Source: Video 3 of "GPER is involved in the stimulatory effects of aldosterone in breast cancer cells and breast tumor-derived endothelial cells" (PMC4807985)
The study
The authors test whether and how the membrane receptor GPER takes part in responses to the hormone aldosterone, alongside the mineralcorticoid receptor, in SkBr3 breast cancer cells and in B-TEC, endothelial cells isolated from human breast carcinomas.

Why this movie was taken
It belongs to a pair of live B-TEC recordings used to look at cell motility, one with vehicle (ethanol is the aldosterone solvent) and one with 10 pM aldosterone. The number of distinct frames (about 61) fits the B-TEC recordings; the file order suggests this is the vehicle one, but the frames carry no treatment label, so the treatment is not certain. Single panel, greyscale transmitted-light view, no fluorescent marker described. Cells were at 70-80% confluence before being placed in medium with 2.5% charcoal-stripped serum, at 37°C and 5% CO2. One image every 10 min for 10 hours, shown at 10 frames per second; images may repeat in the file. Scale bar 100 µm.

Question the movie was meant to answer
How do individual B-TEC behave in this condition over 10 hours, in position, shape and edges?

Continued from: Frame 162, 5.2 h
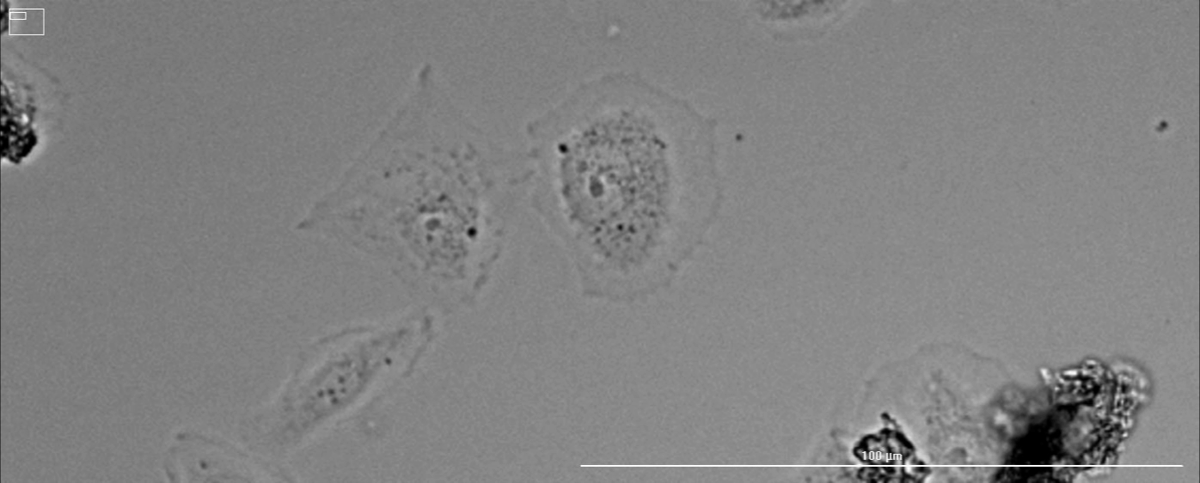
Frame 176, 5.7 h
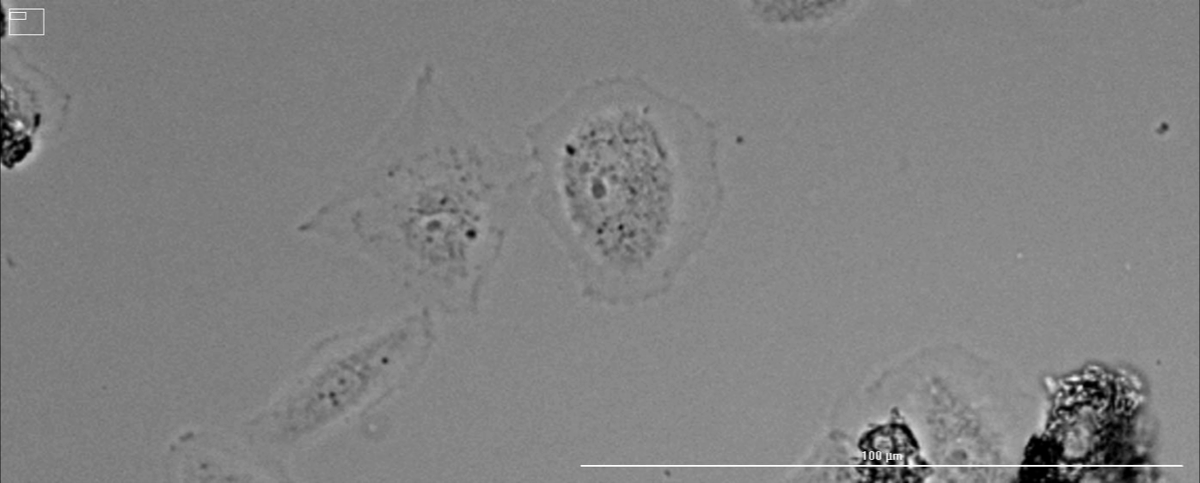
The resident B-TEC stay anchored over these 0.5 h, and the near absence of stage shift makes that clearer: the round and polygonal nuclei and the polygonal cell's left and upper corners hold to within about 1 µm. The polygonal cell shows sharper tapers at both corners and a slightly more concave edge between them. Cortical tension pulling the free edge in between fixed adhesions would give this shape, though focus may also sharpen the outline. The bridge particle creeps about 1 µm toward the round cell's granular centre, over two successive steps, so slow inward carriage is not excluded.

The pale body on the dark mass fades by 5.5 h and is out of view by 5.7 h, as the lower flank of the mass draws away from the flat cell while its upper tip stays put. This fits an aggregate pivoting about an attached point; the body may be hidden or lost, so its identity stays open. The flat cell keeps its margin, and the jagged clump rocks another 2 µm or so.

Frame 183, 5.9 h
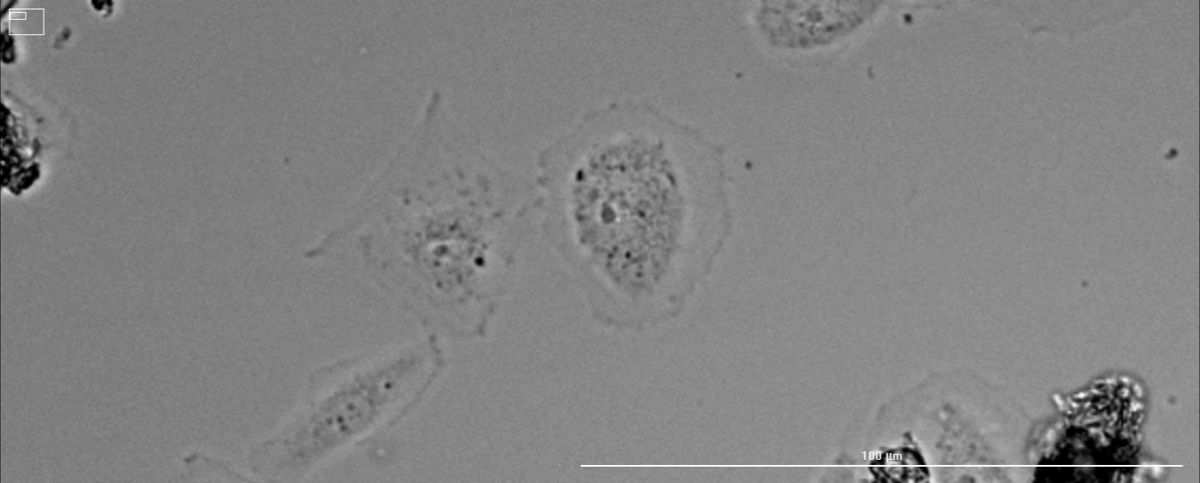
The resident B-TEC remain anchored, with adhesion still outweighing traction. After subtracting the roughly 4.5 µm stage shift shared with substrate particles, the round and polygonal nuclei, the bridge particle and the polygonal cell's corners hold to within about 0.5 µm. The bridge particle's inward creep has therefore paused again. The polygonal cell's tapers fade without retracting, so their sharpening at 5.7 h was probably focus, and I no longer count it as evidence of rising cortical tension. A granule in the spindle cell moves about 1 µm toward the cell's middle while the upper tip stays fixed, suggesting internal transport only.

The dark mass keeps tipping: its upper edge rises 2-3 µm, and its lower flank swings about 3 µm back toward the flat cell, carrying a blurred, smooth-edged lobe that could be the lost pale body. This reversal fits passive rocking better than crawling. The flat cell's margin does not respond.

Small particles appear or vanish on the open substrate, so loose debris is still moving. The upper neighbours look larger only because the shift exposes them.

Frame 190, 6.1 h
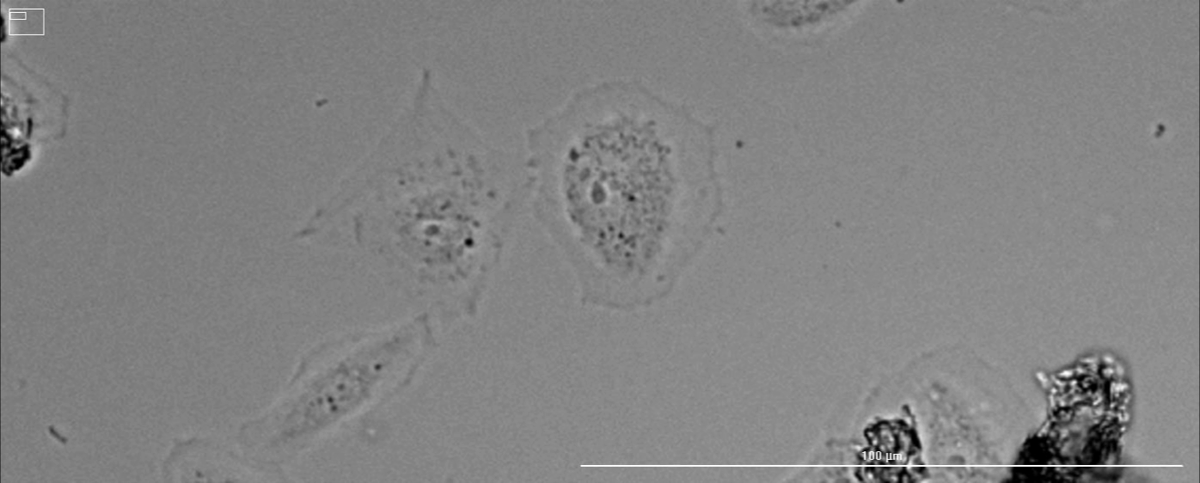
The resident B-TEC remain anchored, with no front emerging. Once the roughly 4 µm stage shift shared with substrate particles is subtracted, the round and polygonal nuclei, the polygonal cell's two corners and the spindle's upper tip hold to within about 0.5 µm. The bridge particle stays within about 1 µm, so its inward creep has not clearly resumed. Thin margins look crisper on several separate cells at once, including the dense left-border cell, but without net advance; this favours focus over a coordinated lamella response.

The dark mass reverses again: its lower flank draws back about 5 µm from the flat cell and the smooth lobe there disappears, while its upper end shifts only about 1 µm. A paler patch inside the mass could be the lobe folded under it, or a gap. This back-and-forth supports passive rocking. The flat cell does not visibly respond, although the jagged clump on it rocks about 1.5 µm.

Loose debris continues to come and go on the open substrate.

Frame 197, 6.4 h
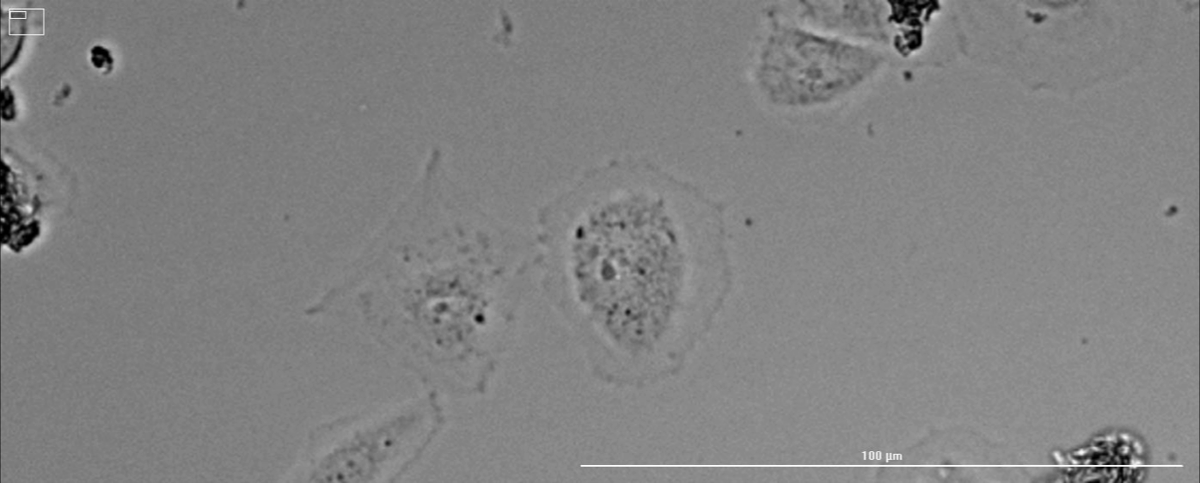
The resident B-TEC remain anchored, and the large change in view is a stage shift of about 13 µm rather than migration. With that shift subtracted, the round and polygonal nuclei, the polygonal cell's two corners and the spindle's upper tip hold to within about 0.5 µm, and the bridge particle makes no clear progress. The round cell still has its lamella all round, so protrusion has not become polarised. The polygonal cell's outer flanks fade again without retracting, which supports focus as the cause of their crispness at 6.1 h.

The upper end of the dark mass stays within about 1 µm, although its side projection draws in by about 2 µm, as passive rocking would allow. Its lower flank, the jagged clump and most of the flat cell are now cropped.

The shift also exposes two closely apposed upper cells with a narrow boundary between them, plus a very flat cell with a faint margin. They could be ordinary neighbours or recent sisters; no division was seen.

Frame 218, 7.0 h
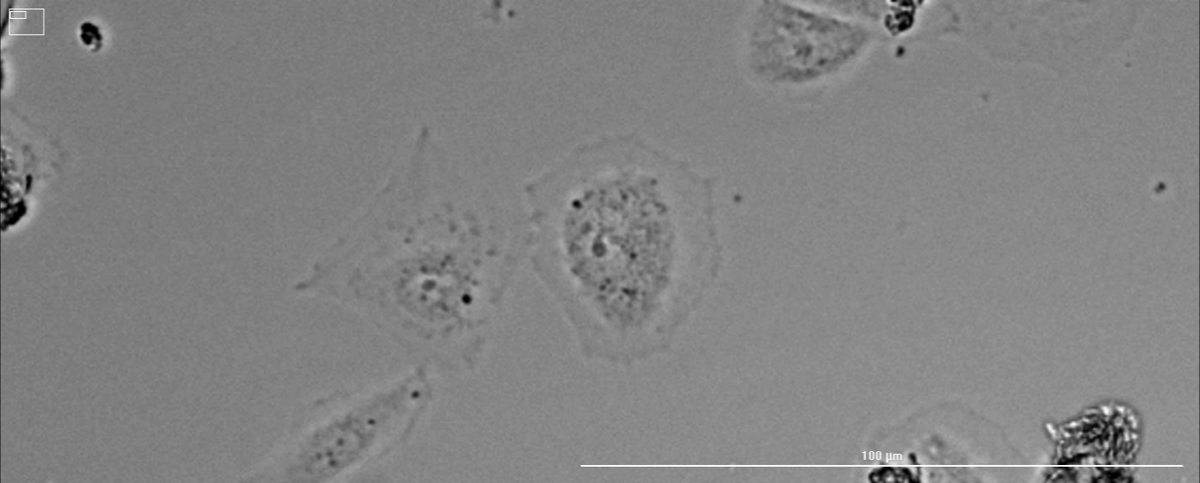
The resident B-TEC stay anchored, with adhesion still outweighing traction and no front emerging. Once the roughly 4.5 µm stage shift shared with substrate particles is subtracted, the round and polygonal nuclei, the polygonal cell's two corners and the spindle's upper tip hold to within about 0.5 µm. The dense left-border cell's margin sharpens at 6.6 h and softens again without net advance, which points to focus.

The bridge particle resumes its creep, moving about 1.5 µm along the upper-left edge of the round cell's granular centre while the nucleus stays still. This stop-and-start path still favours local cortical tugging or sliding over steady inward flow.

A dark dot appears near the spindle's tip at 7.0 h. A particle lay beside its flank at 6.8 h, so debris drifting onto the cell is likely, though a granule transported inside it cannot be excluded.

The dark mass rises about 1 µm as its upper fold opens into a rounded lobe, consistent with continued rocking; the flat cell's margin does not retract.

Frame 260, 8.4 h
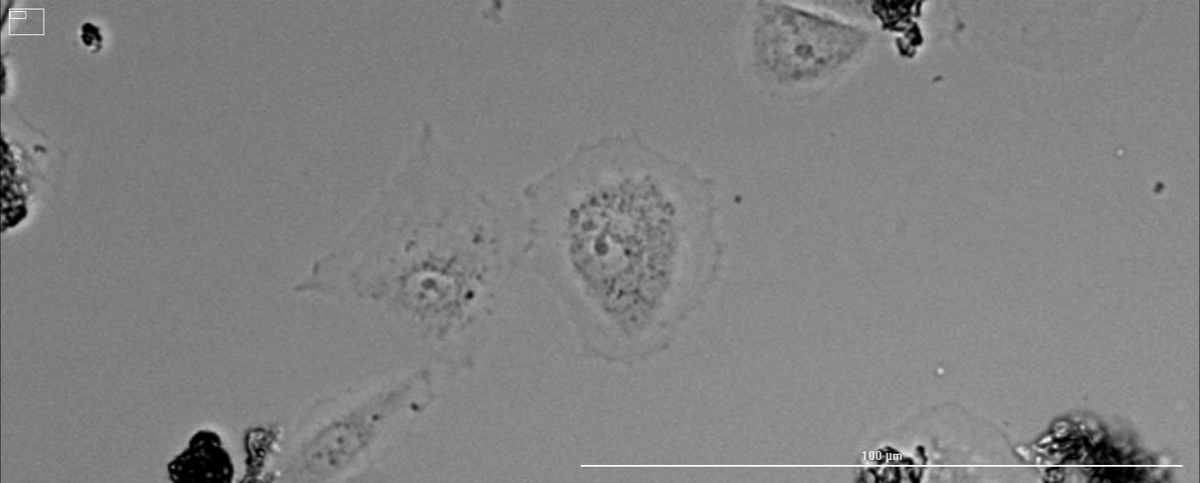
The resident B-TEC stay anchored through another 1.4 h, and with almost no net stage shift this needs little correction. The polygonal cell's nucleus and corners, and the round cell's lamella, hold within about 1 µm. Inside that fixed outline, the round cell's granular centre edges about 1 µm away from its neighbour, probably small organelle or cortical rearrangement rather than a step. The bridge particle advances about 1-2 µm along the margin of the granular centre and then fades between 8.0 and 8.4 h until it resembles the nearby granules; it may have detached, defocused or been taken up.

The dot at the spindle's tip slides about 2 µm down and lies at the flank, which favours a surface particle over an internal granule.

Loose material accumulates. Two dark clumps appear beside the spindle between 8.0 and 8.4 h, too abruptly for crawling, while the upper clump extends and the dark mass tips about 5 µm toward the flat cell. These are probably dead-cell aggregates, suggesting losses elsewhere, yet the flat cell's margin holds. The left-border cell gains a speck on its thin margin without net advance.

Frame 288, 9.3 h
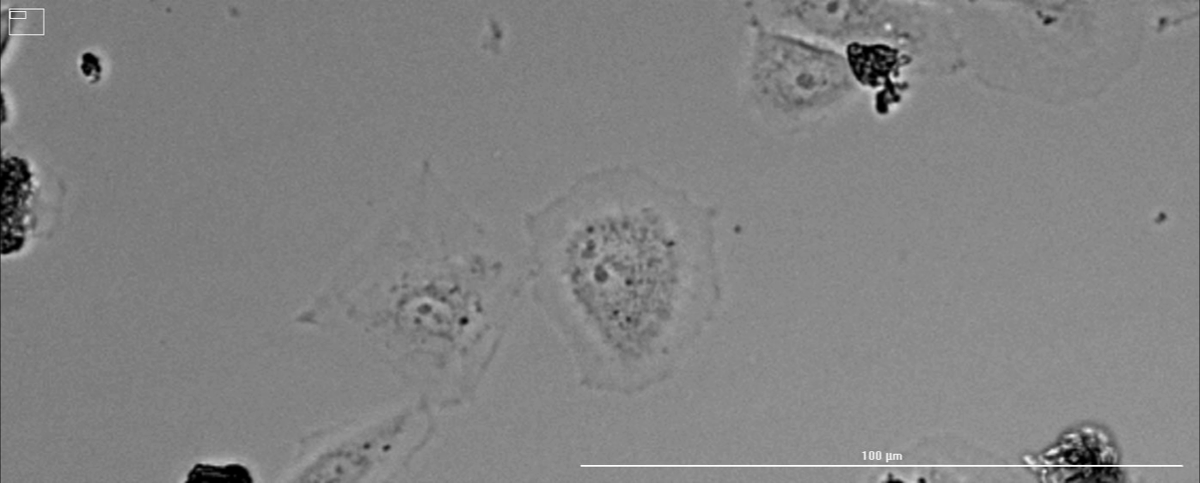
The resident B-TEC stay anchored, so adhesion still outweighs traction late in the recording. Beyond the roughly 5 µm stage shift shared with substrate particles, the round nucleus and the polygonal cell's left corner hold within about 1 µm. The polygonal cell's nucleus edges slightly more than 1 µm away from the spindle-facing side while its corners stay put, so it is repositioning within a fixed outline. Its upper taper looks fainter and perhaps 1 µm shorter, too little to call retraction. The margin facing the spindle sharpens at 9.3 h without clear advance, so focus may explain it.

The dot on the spindle moves about 3 µm toward the cell's middle by 8.9 h, pauses, then covers another 2 µm by 9.3 h, while a neighbouring granule shifts only about 1 µm and the tip stays put. It now lies within the outline, so carriage on the surface or inside the cell both remain possible.

The aggregates move independently. The dark mass draws in its outer flank within 0.3 h, the upper clump shifts 5-6 µm onto a neighbour's tip, and the paler clump slips beside the spindle, then out of view. Passive drift or rocking fits better than crawling.

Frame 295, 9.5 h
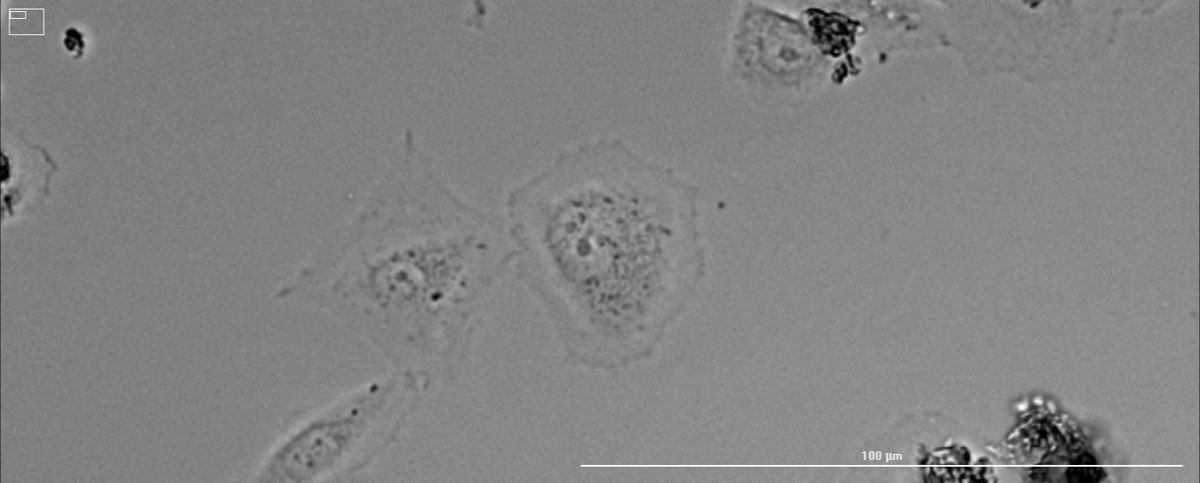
The resident B-TEC keep their outlines while their contents rearrange abruptly. Beyond the stage shift of about 5 µm shared with substrate particles, the polygonal cell's two corners and the round cell's margin hold within about 1 µm. The polygonal nucleus, however, moves about 1.5 µm away from the spindle-facing side, and a dark granule beside it about 1-2 µm, so the whole perinuclear region repositions. The granule patterns of both cells change far more than in an ordinary step, about as much as they usually do over many steps. Either images are missing between these two, or several cells rearranged at once; a gap seems more likely, because loose material jumps too.

At the left border, dark granular material recedes further than the stage shift explains, exposing a thin cell beneath it. Its margin is sharper and about 1.5 µm farther out, a small lamella advance unless focus contributes.

The upper clump slides 4-5 µm onto its neighbour, the clump beside the spindle disappears, and the jagged clump moves roughly 9 µm toward the dark mass, so any tether to the flat cell is weak. The spindle's dots now lie closer to its tip; across a possible gap they cannot be identified as the same particles.

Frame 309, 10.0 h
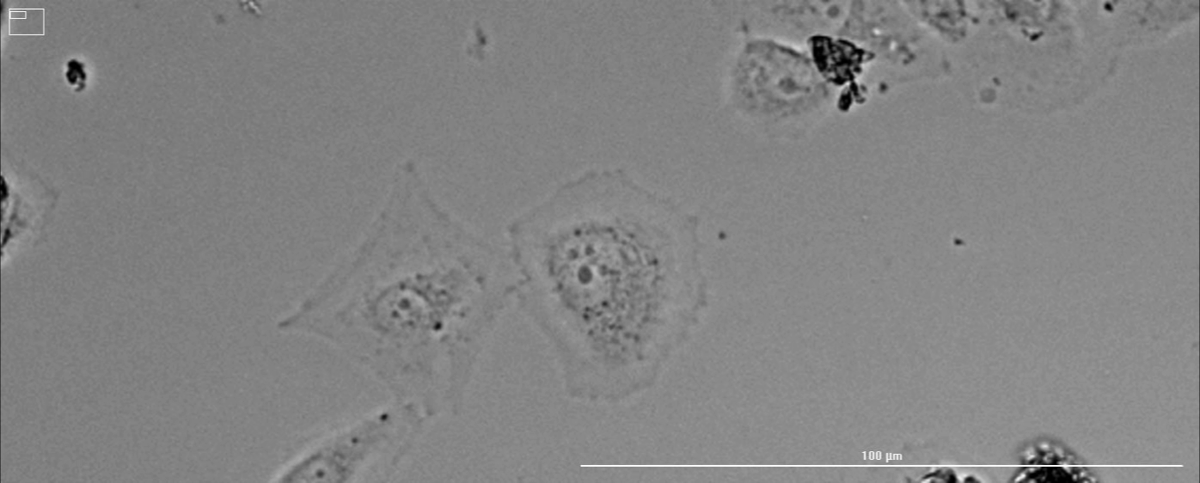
The round and polygonal cells end the recording still anchored, with edge remodelling never becoming sustained crawling. After subtracting the net stage shift of about 5 µm, the polygonal cell's left and upper corners hold to within about 0.5 µm, while both nuclei drift another 0.6-0.8 µm inside fixed outlines. Stable adhesions probably still balance traction. The round cell keeps its encircling lamella and its bridge to the polygonal neighbour, whose concave edges look clearer without advancing, so focus may contribute. The left-border cell's margin fades but stays where it lay at 9.5 h, so its small advance is held rather than continued.

The outer spindle dot moves about 1.5-2 µm toward the tip while its inner neighbour stays within about 0.5 µm, favouring independent carriage or sliding over cell movement.

The dark mass rocks by 2-3 µm, and a speck and a pale, 3 µm body appear, probably drifting debris, although the body overlies a flat upper cell and could be a vacuole. With treatment unconfirmed, this immobility cannot reveal aldosterone's effect.

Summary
B-TEC crawl when actin-driven protrusion, new adhesion, contraction and rear release favour one direction. Here the two fully visible cells stayed spread without that bias. From the first to the last image the polygonal cell held its left and upper corners to within about 1 µm of a substrate particle, and the round cell's outline held to well under 1 µm. Larger jumps, such as about 13 µm at 6.4 h, were stage shifts.

Contents moved inside these fixed outlines. The round cell's nucleus drifted steadily about 3 µm away from the bridge side and the polygonal cell's moved about 3 µm after 8.4 h, half of it in one abrupt step at 9.5 h. A particle travelled about 10 µm from the bridge round the granular centre between 1.4 and 7.7 h, then faded.

Not every cell stayed spread. Beside the flat cell, a tapering neighbour rounded into a closed oval, about 9 by 12 µm, between 2.0 and 4.3 h, and another neighbour's process withdrew about 8 µm by 4.8 h, leaving a thin thread. Most other fast change came from loose material, notably the mass arriving at 4.8 h.

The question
Partly answered. The round and polygonal cells did not migrate: outlines kept position and shape, and no front formed. Their repeated edge fading and sharpening without net advance mostly fits focus. Cropped cells were more varied: one rounded, one process retracted, and the left-border margin ended about 1.5 µm farther out.

Only two cells can be followed whole, and ten-minute sampling could miss brief ruffles. The file holds 45 distinct images, not about 61, and granule patterns jump abruptly between 9.3 and 9.5 h, so images are probably missing there and times from frame number are approximate. The paper's companion B-TEC recording, which has circled cells, shows one crawling roughly 35 µm past a resting clump while others hold still, so this kind of recording can reveal crawling. This movie has no such circles, as in the unmarked SkBr3 recording, which supports the vehicle reading without proving it. One field per condition cannot show an effect of aldosterone, the mineralocorticoid receptor or GPER.

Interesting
1. Both nuclei move about 3 µm while the margins stay put. This could be early internal polarisation that never reaches the edge, or undirected rearrangement. The shifts are clear, their meaning is not. Labelling nucleus, centrosome and actin, with and without dynein or myosin inhibitors, would test it.

2. One cell rounds while cells tens of micrometres away do not. It may have lost adhesion, entered mitosis or begun to die; a nucleus-like zone still visible at 4.3 h makes mitosis less likely, and its fate is hidden by the dark mass. In other cells, partial adhesion loss alone can trigger rounding [PMC10165398]. Rounding is clear, cause a guess. Histone, paxillin and caspase reporters in a wider field would separate these.

3. The polygonal cell's corners persist, and dark aggregates accumulate without making the nearby flat cell's visible margin retract. The corners may be long-lived adhesions under tension; the aggregates may be cells dying in low, stripped serum, or older debris drifting in. Traction microscopy, laser cutting, membrane-permeability dyes and serum controls would help.

